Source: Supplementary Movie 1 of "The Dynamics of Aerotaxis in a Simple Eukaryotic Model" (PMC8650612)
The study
The authors ask whether Dictyostelium discoideum amoebae sense oxygen gradients and respond to them, using wild-type cells and signalling and catalase mutants.

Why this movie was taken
It is the basic confinement assay with growing cells (wild-type AX2 in the matching figure). A 10-µl drop of about 50,000 cells was left to attach in a well, covered with axenic medium, then covered with two 14-mm glass coverslips to create an oxygen gradient. Transmitted light, 5x objective, no fluorescent marker; one panel, showing part of the roughly circular cell cluster and the bare surface beside it. The printed clock runs 00:00:00 to 00:05:00; the supplement gives 0-5 hours, so it appears to read days:hours:minutes, about 3 min per frame. No scale bar in the frames.

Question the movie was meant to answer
How, if at all, do the arrangement, shape and movement of cells in the cluster change during confinement?

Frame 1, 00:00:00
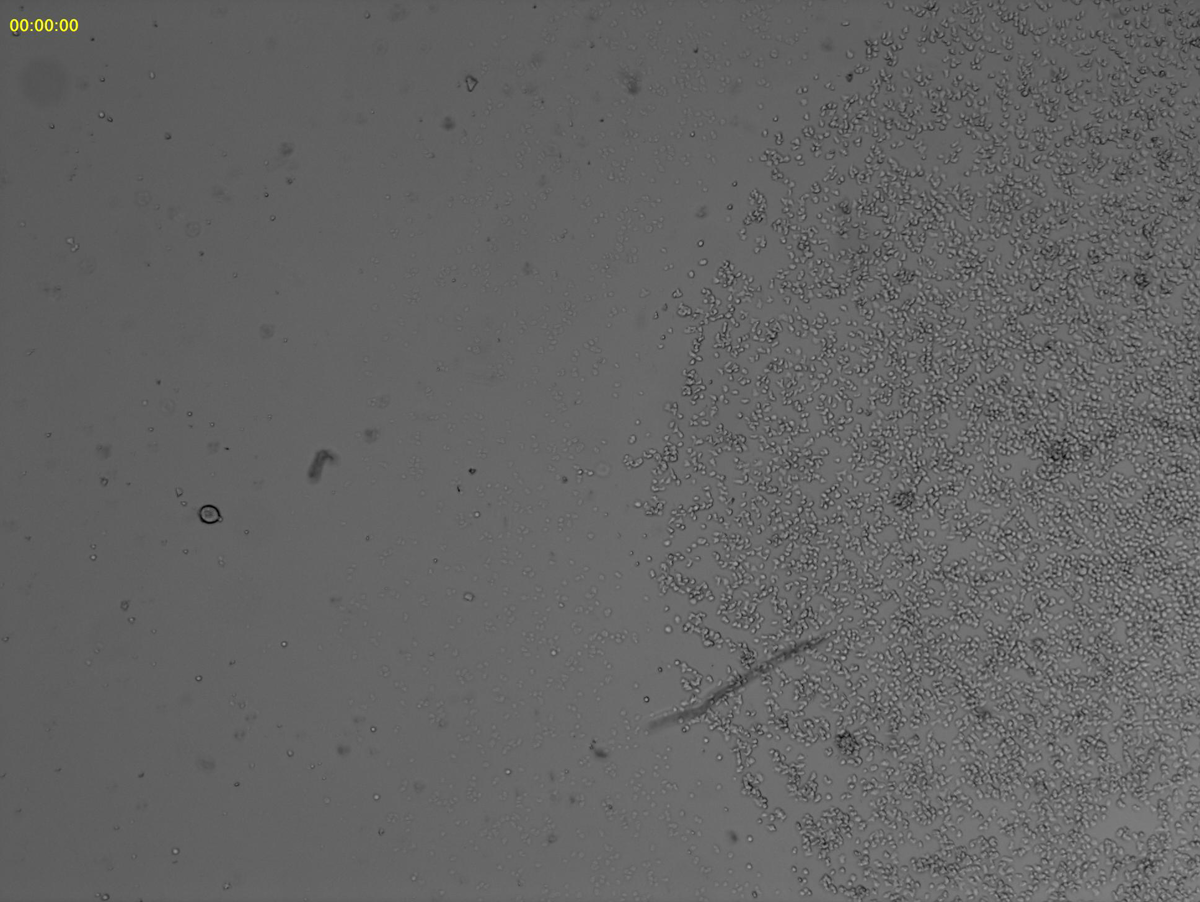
The system is a patch of growing Dictyostelium amoebae that crawl individually over the surface by pushing out actin-driven pseudopods and contracting the rear with myosin II, while taking in axenic medium largely by macropinocytosis. They are aerobic, and their mitochondria draw oxygen from the thin fluid layer. Under the coverslips, replenishment should come mainly by diffusion from the distant edges, so respiration should deplete oxygen most deeply inside the patch and leave it higher over the bare surface outside. The experiment asks whether the cells respond to such a gradient by changing their speed, direction or arrangement. Nutrients, secreted signals and crowding would also vary across the patch, so outward movement alone would not prove that cells sense oxygen.

At the start, the amoebae still hold the pattern left by the settled drop: most are attached singly or in small groups, with a few darker, piled-up clumps, dense toward the interior and thinning to a ragged margin. They are compact to slightly elongated, without an obvious common orientation, and no dense ring separates rim from core. The surface outside has few clearly recognisable amoebae. The population therefore looks unpolarised; one frame cannot show motility, and oxygen itself is not measured here.

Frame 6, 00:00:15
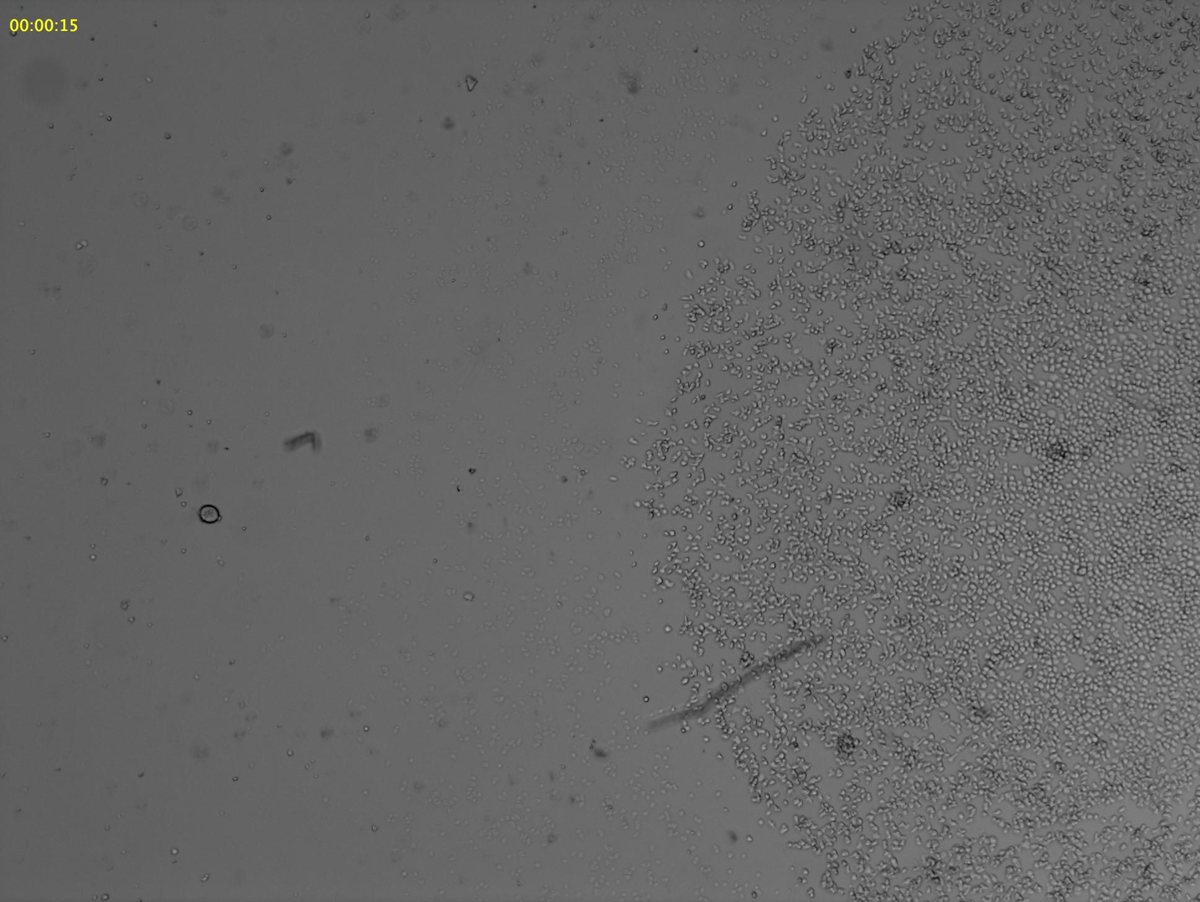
The interior amoebae change state first: those deepest in the visible patch go from irregular, often elongated and clustered to rounder, paler and evenly spaced, and they stop crawling. Nearly all cells change place between frames at the start, but within 3–6 minutes the deepest hold their positions from frame to frame, and by 15 minutes this arrest has swept outward by roughly 15 cell lengths. Cells in the outer belt stay compact or elongated, unevenly grouped, and keep moving at full activity. The margin has hardly advanced, and no dense ring has formed; the larger clumps persist.

This inside-first pattern fits respiration drawing down oxygen fastest where cells are most crowded and farthest from resupply. Severe oxygen lack probably limits ATP for actin turnover and myosin II contraction; in other work, blocking Dictyostelium respiration with azide changes cell shape within minutes and rounds the cells within an hour [PMC8635511]. Moderate hypoxia would not do this, since amoebae at 0.4% oxygen crawl more, not less [PMC8378850], so the centre may be close to anoxic. Accumulated secreted factors, or coverslips pressing unevenly on the cells, could contribute. Directed escape is not yet evident.

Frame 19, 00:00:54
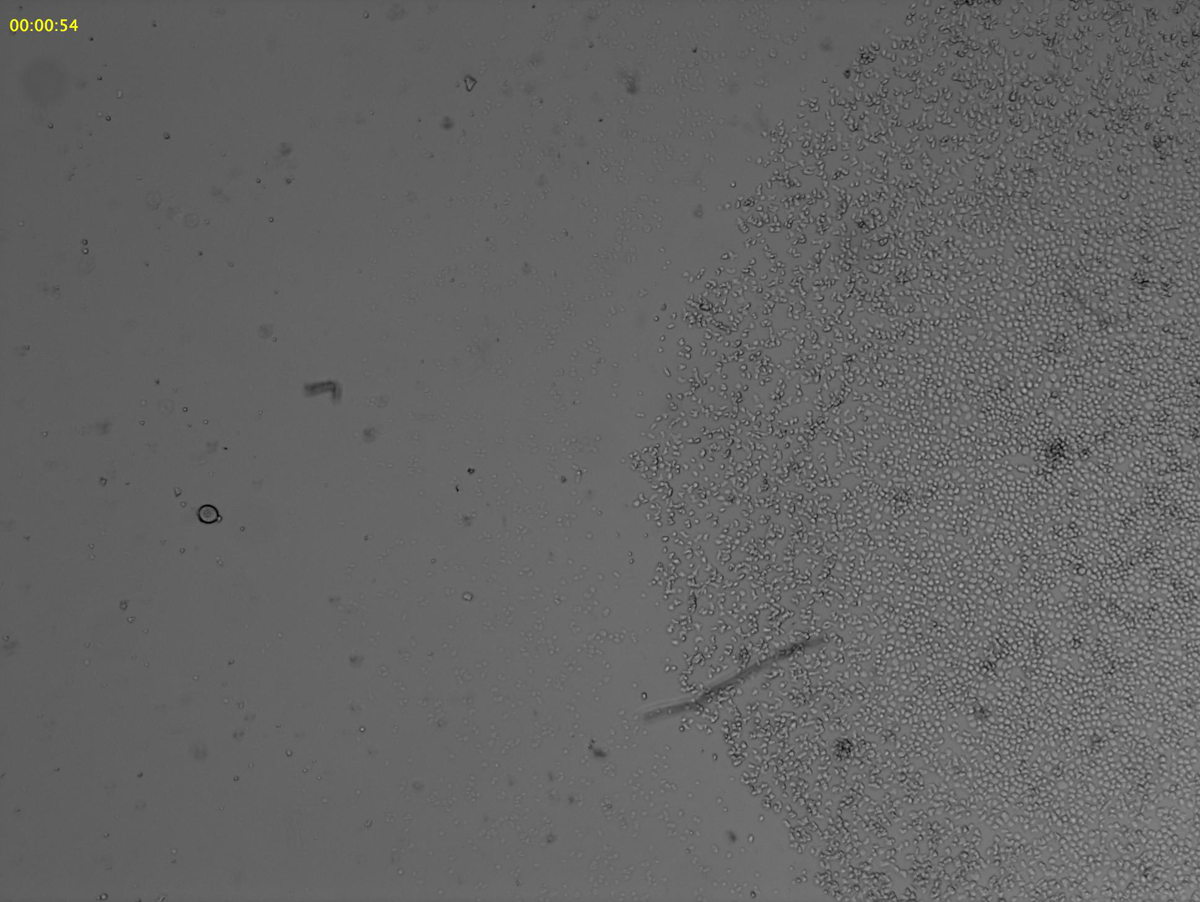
The rounded, arrested state keeps spreading outward, taking over amoebae that were elongated, unevenly grouped and crawling at 15 minutes. Its front advances by about 10 more cell lengths and now follows the patch margin, leaving a narrower outer belt of irregular cells that still change position as freely as at the start. The advance is fast at first and slows after about 20 minutes. Because the margin barely moves, this looks like cells converting in place rather than the population migrating. The same progression fits a low-oxygen zone widening as respiration outpaces diffusion, then approaching a balance near the better-supplied rim. That remains an inference, since a secreted factor building up centrally could make a similar front.

Inside the zone, cells fill former bare gaps, and one mid-patch clump loosens into its surroundings, so not all larger clumps persist as I noted earlier. Flattening and weaker cell–cell contacts could contribute; crawling probably adds little once cells have stopped. The belt is still patchy, with no dense ring or clear outward escape yet.

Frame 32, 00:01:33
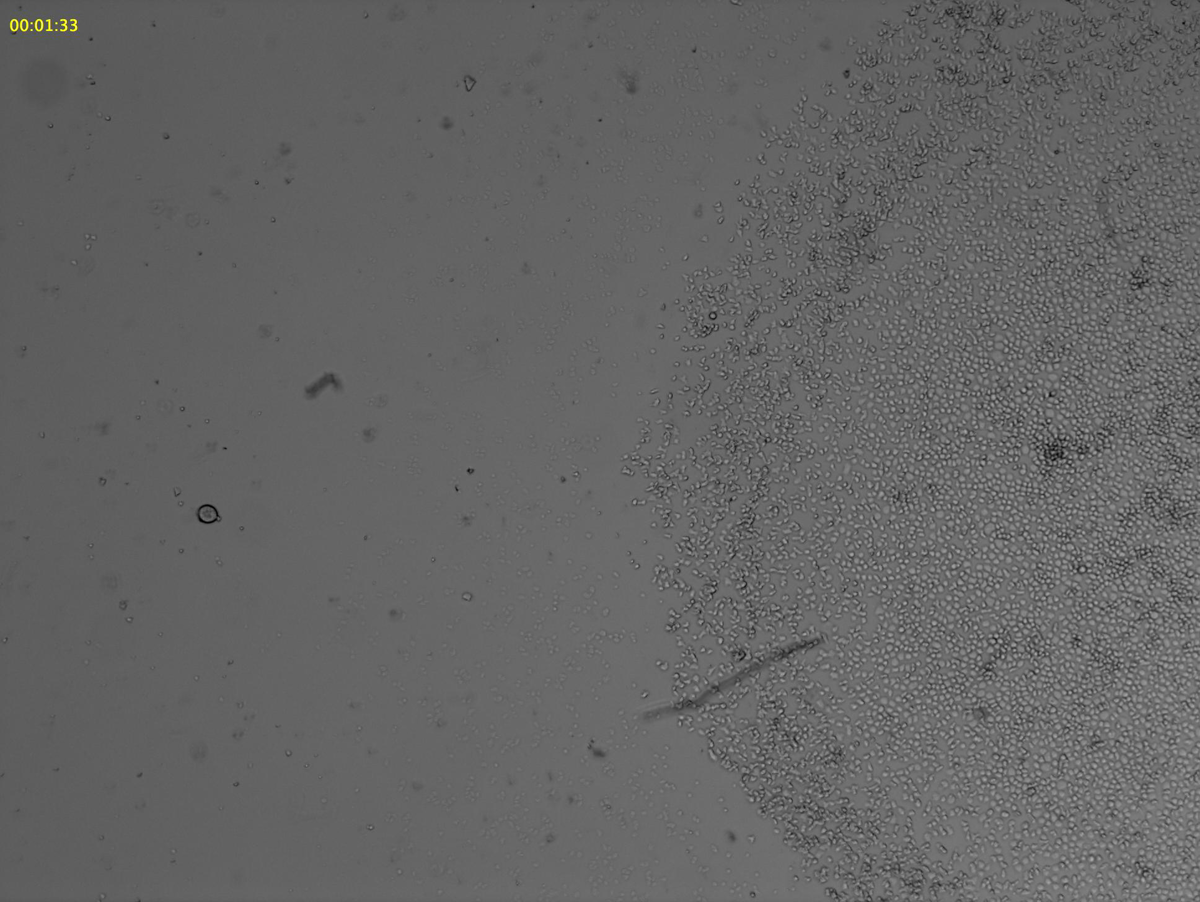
The amoebae in the outer belt are gathering into a denser band, the first sign that the population is being reorganised and not just changing shape. Irregular, elongated cells crowd into dark patches that increasingly join up along the inner side of the belt. Just behind them lies a looser zone of rounded, pale cells, while the margin barely moves. The belt narrows gradually throughout, so conversion in place, which I favoured earlier, no longer seems enough: a net outward shift of cells from the belt's inner part probably contributes.

Division is unlikely to explain such local crowding within 39 minutes, since axenic AX2 typically doubles in about 8–10 hours. Cells on the low-oxygen side may bias their pseudopods toward better-supplied fluid, or leave by changing speed with oxygen level. A secreted repellent or increased adhesion remains possible. Deep inside, rounded cells stay spread out, but some dark clumps enlarge, so local movement or adhesion persists there.

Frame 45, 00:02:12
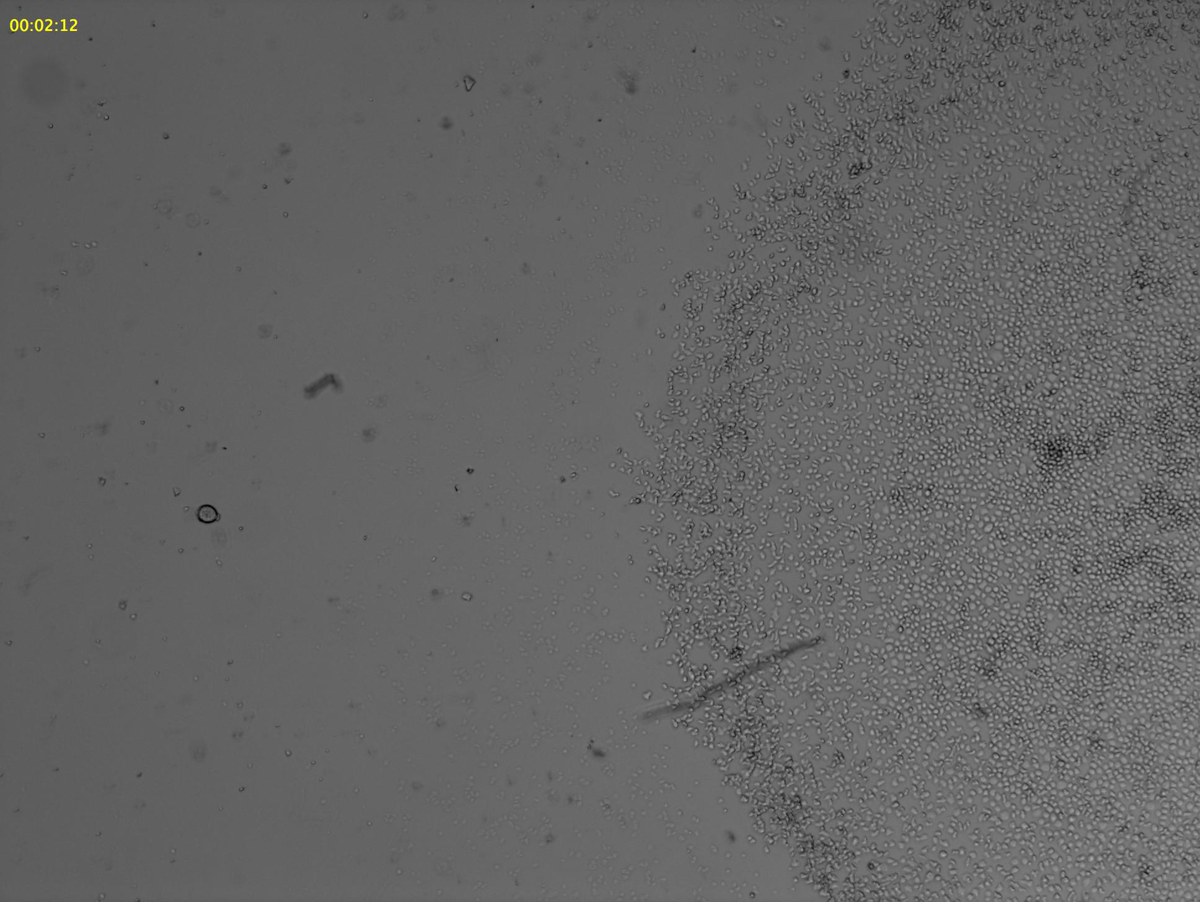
The amoebae are forming a ring: patches along the inner belt have linked into a narrower, more continuous arc that follows the patch margin. The arc moves outward by about four or five cell lengths while the margin barely advances, so the belt is compressed mainly from behind. Cells just inside are now more widely spaced, which supports net emigration into the arc; conversion in place alone would not thin them.

Many of these trailing cells are still elongated, and they are in an intermediate state: they shift less between frames than cells in the arc, but more than the arrested cells deeper in. They are probably slowing as their fluid becomes poorer, and are left behind. A steep oxygen drop at the arc could bias cells outward, while better-oxygenated cells ahead have little cue to leave, so cells pile up between. In other work on confined Dictyostelium, such rings travel outward with the oxygen gradient their respiration maintains [PMC8378850]. A secreted repellent could act similarly.

Deep inside, the large clump and the strand of compact cells running from it darken and broaden while most neighbours hold their places, so slow local movement, adhesion or stacking persists there.

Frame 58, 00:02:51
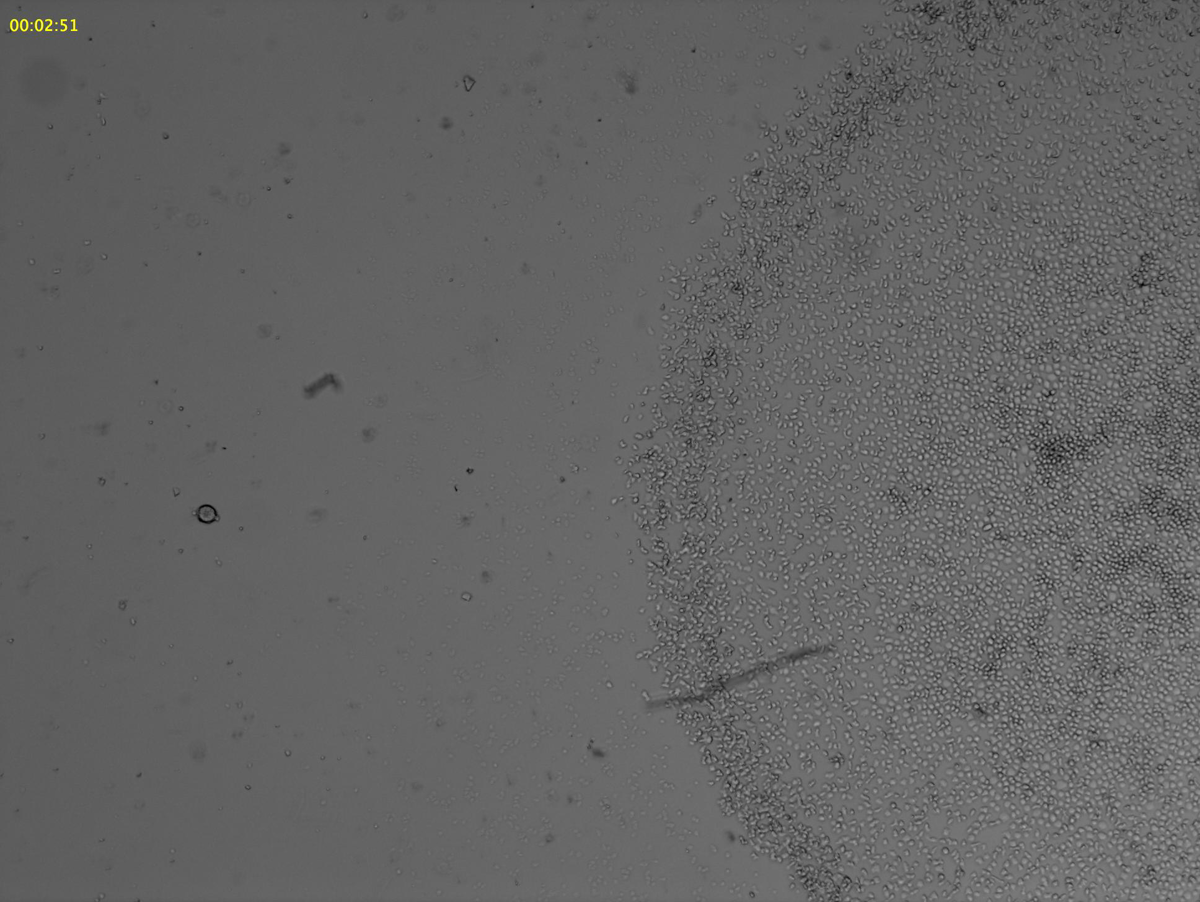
The amoebae have consolidated into a recognisable ring: the last gaps along the arc have largely filled, and most of the looser outer belt has merged into one narrow, crowded band. The band shifts outward by roughly four cell lengths, and the margin now creeps onto bare surface by about one, so the belt is no longer just compressed from behind as I described earlier.

Single amoebae can crawl much farther than this in 39 minutes, so individual speed probably does not set the ring's pace. A likelier control is the slow outward shift of the oxygen gradient, to which the crowded ring's own respiration would contribute. Cells that lag would enter poorer fluid, while those ahead would lose their cue and be overtaken. A self-generated gradient of another chemical could do the same.

The thinned zone behind the ring widens, its cells spaced out and some still elongated. The boundary between freely crawling and slowed cells has moved outward too and now lies along the ring's rear edge, so amoebae the ring leaves behind lose much of their motility. Deeper cells remain densely packed and almost motionless, while their dark clumps broaden, so emigration still draws mainly on the outer population.

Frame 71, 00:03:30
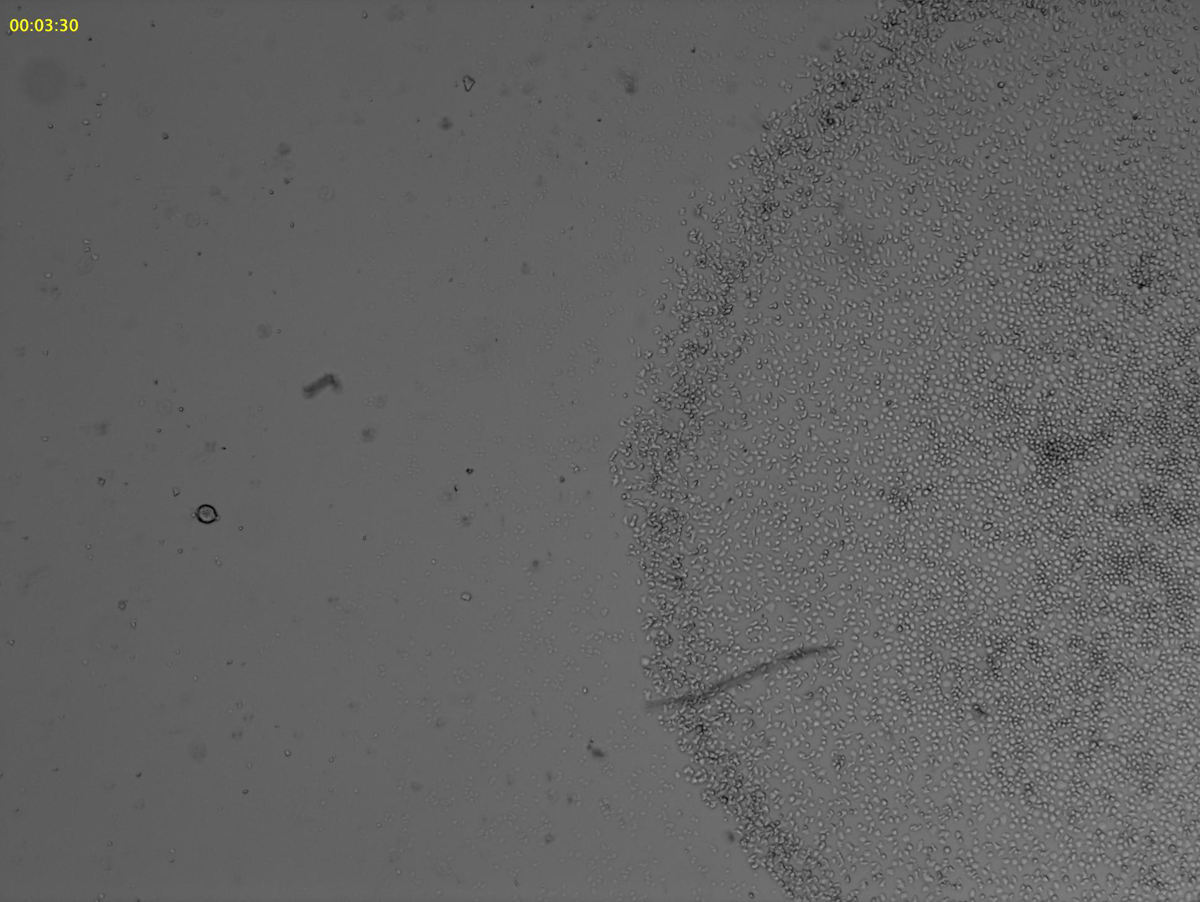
The ring now travels as a unit instead of still assembling. Its inner and outer edges both shift outward by about two cell lengths, at a fairly even pace, so the crowded band stays roughly as narrow while its front cells occupy bare surface. Taking amoebae as about 10 µm long, this is under 1 µm/min, well below typical single-cell crawling speeds in other work, so cells probably shuffle and turn within the band as it drifts. It is also slower than the ring's earlier passage through the populated belt.

The strip the ring vacates is not empty: it holds spaced amoebae, some elongated, so the ring evidently leaves some members behind. These cells change place much less between frames than cells in the band, so falling behind goes with a loss of motility as well as of direction. With few loose cells ahead left to absorb, keeping its density would eventually require division or late arrivals from behind, neither of which can be resolved here; in a similar assay, blocking division eventually stalled the ring [PMC8378850].

The deep clumps barely move and the interior stays packed. Steady drift with a motionless core fits a gradient the ring's own respiration keeps pushing outward, though a secreted or consumed chemical remains possible.

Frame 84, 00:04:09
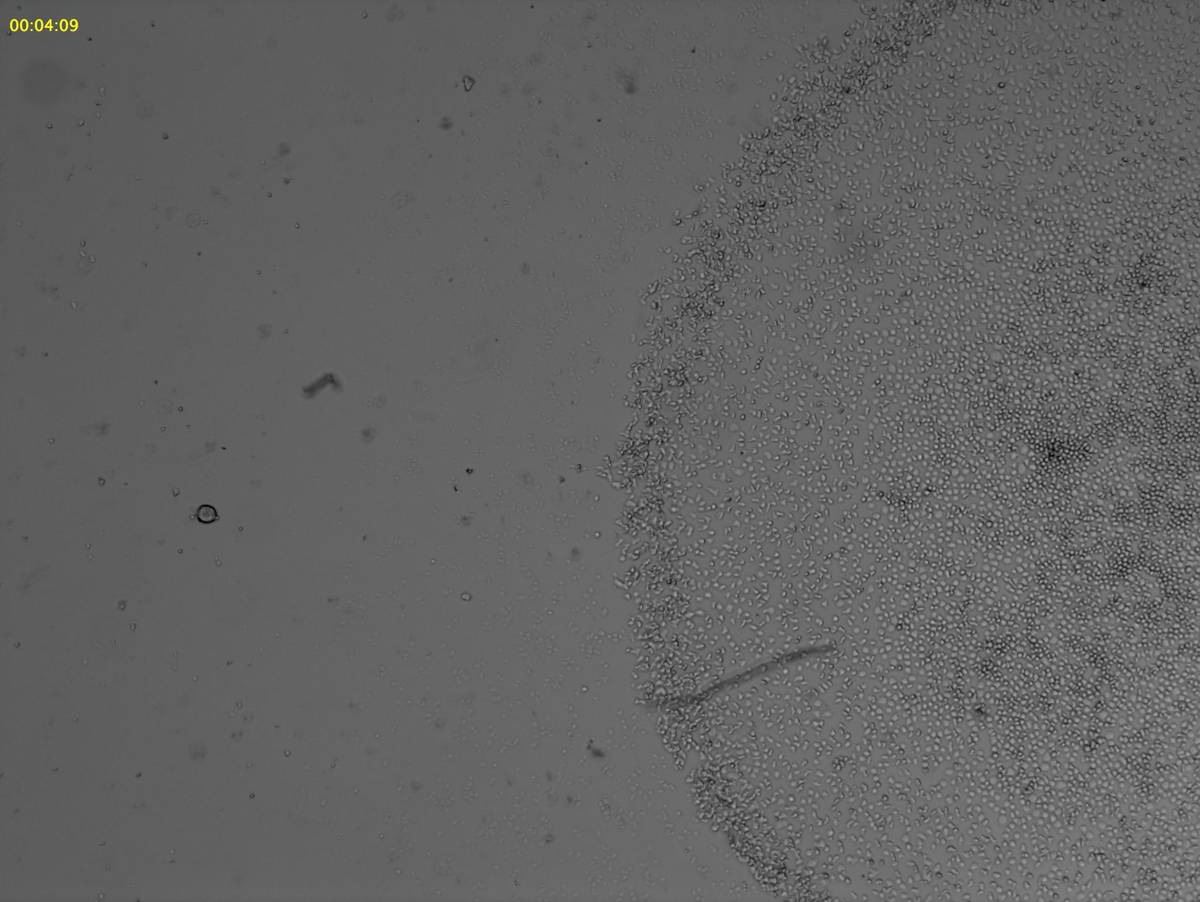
The ring keeps migrating at much the same slow pace, so its movement looks self-sustaining and not a brief response to being covered. The crowded band moves outward by roughly another two cell lengths all along the visible arc, without clearly broadening or dispersing. Its front edge is slightly lobed, with one small group protruding, but no cells stream away onto the open surface. That suggests cells advance only as far as the cue carries them, as expected if better-oxygenated fluid ahead gives little reason to go on.

The band again leaves a sparse trail of spaced, often elongated amoebae, and the gap between ring and dense core widens. With an 8–10 h doubling time, division would add only about 5% to the ring in 39 minutes, so it could offset a modest loss of cells but not a large one.

The packed core and its clumps hardly move. Steady drift supports a self-maintained gradient but does not identify oxygen as the cue.

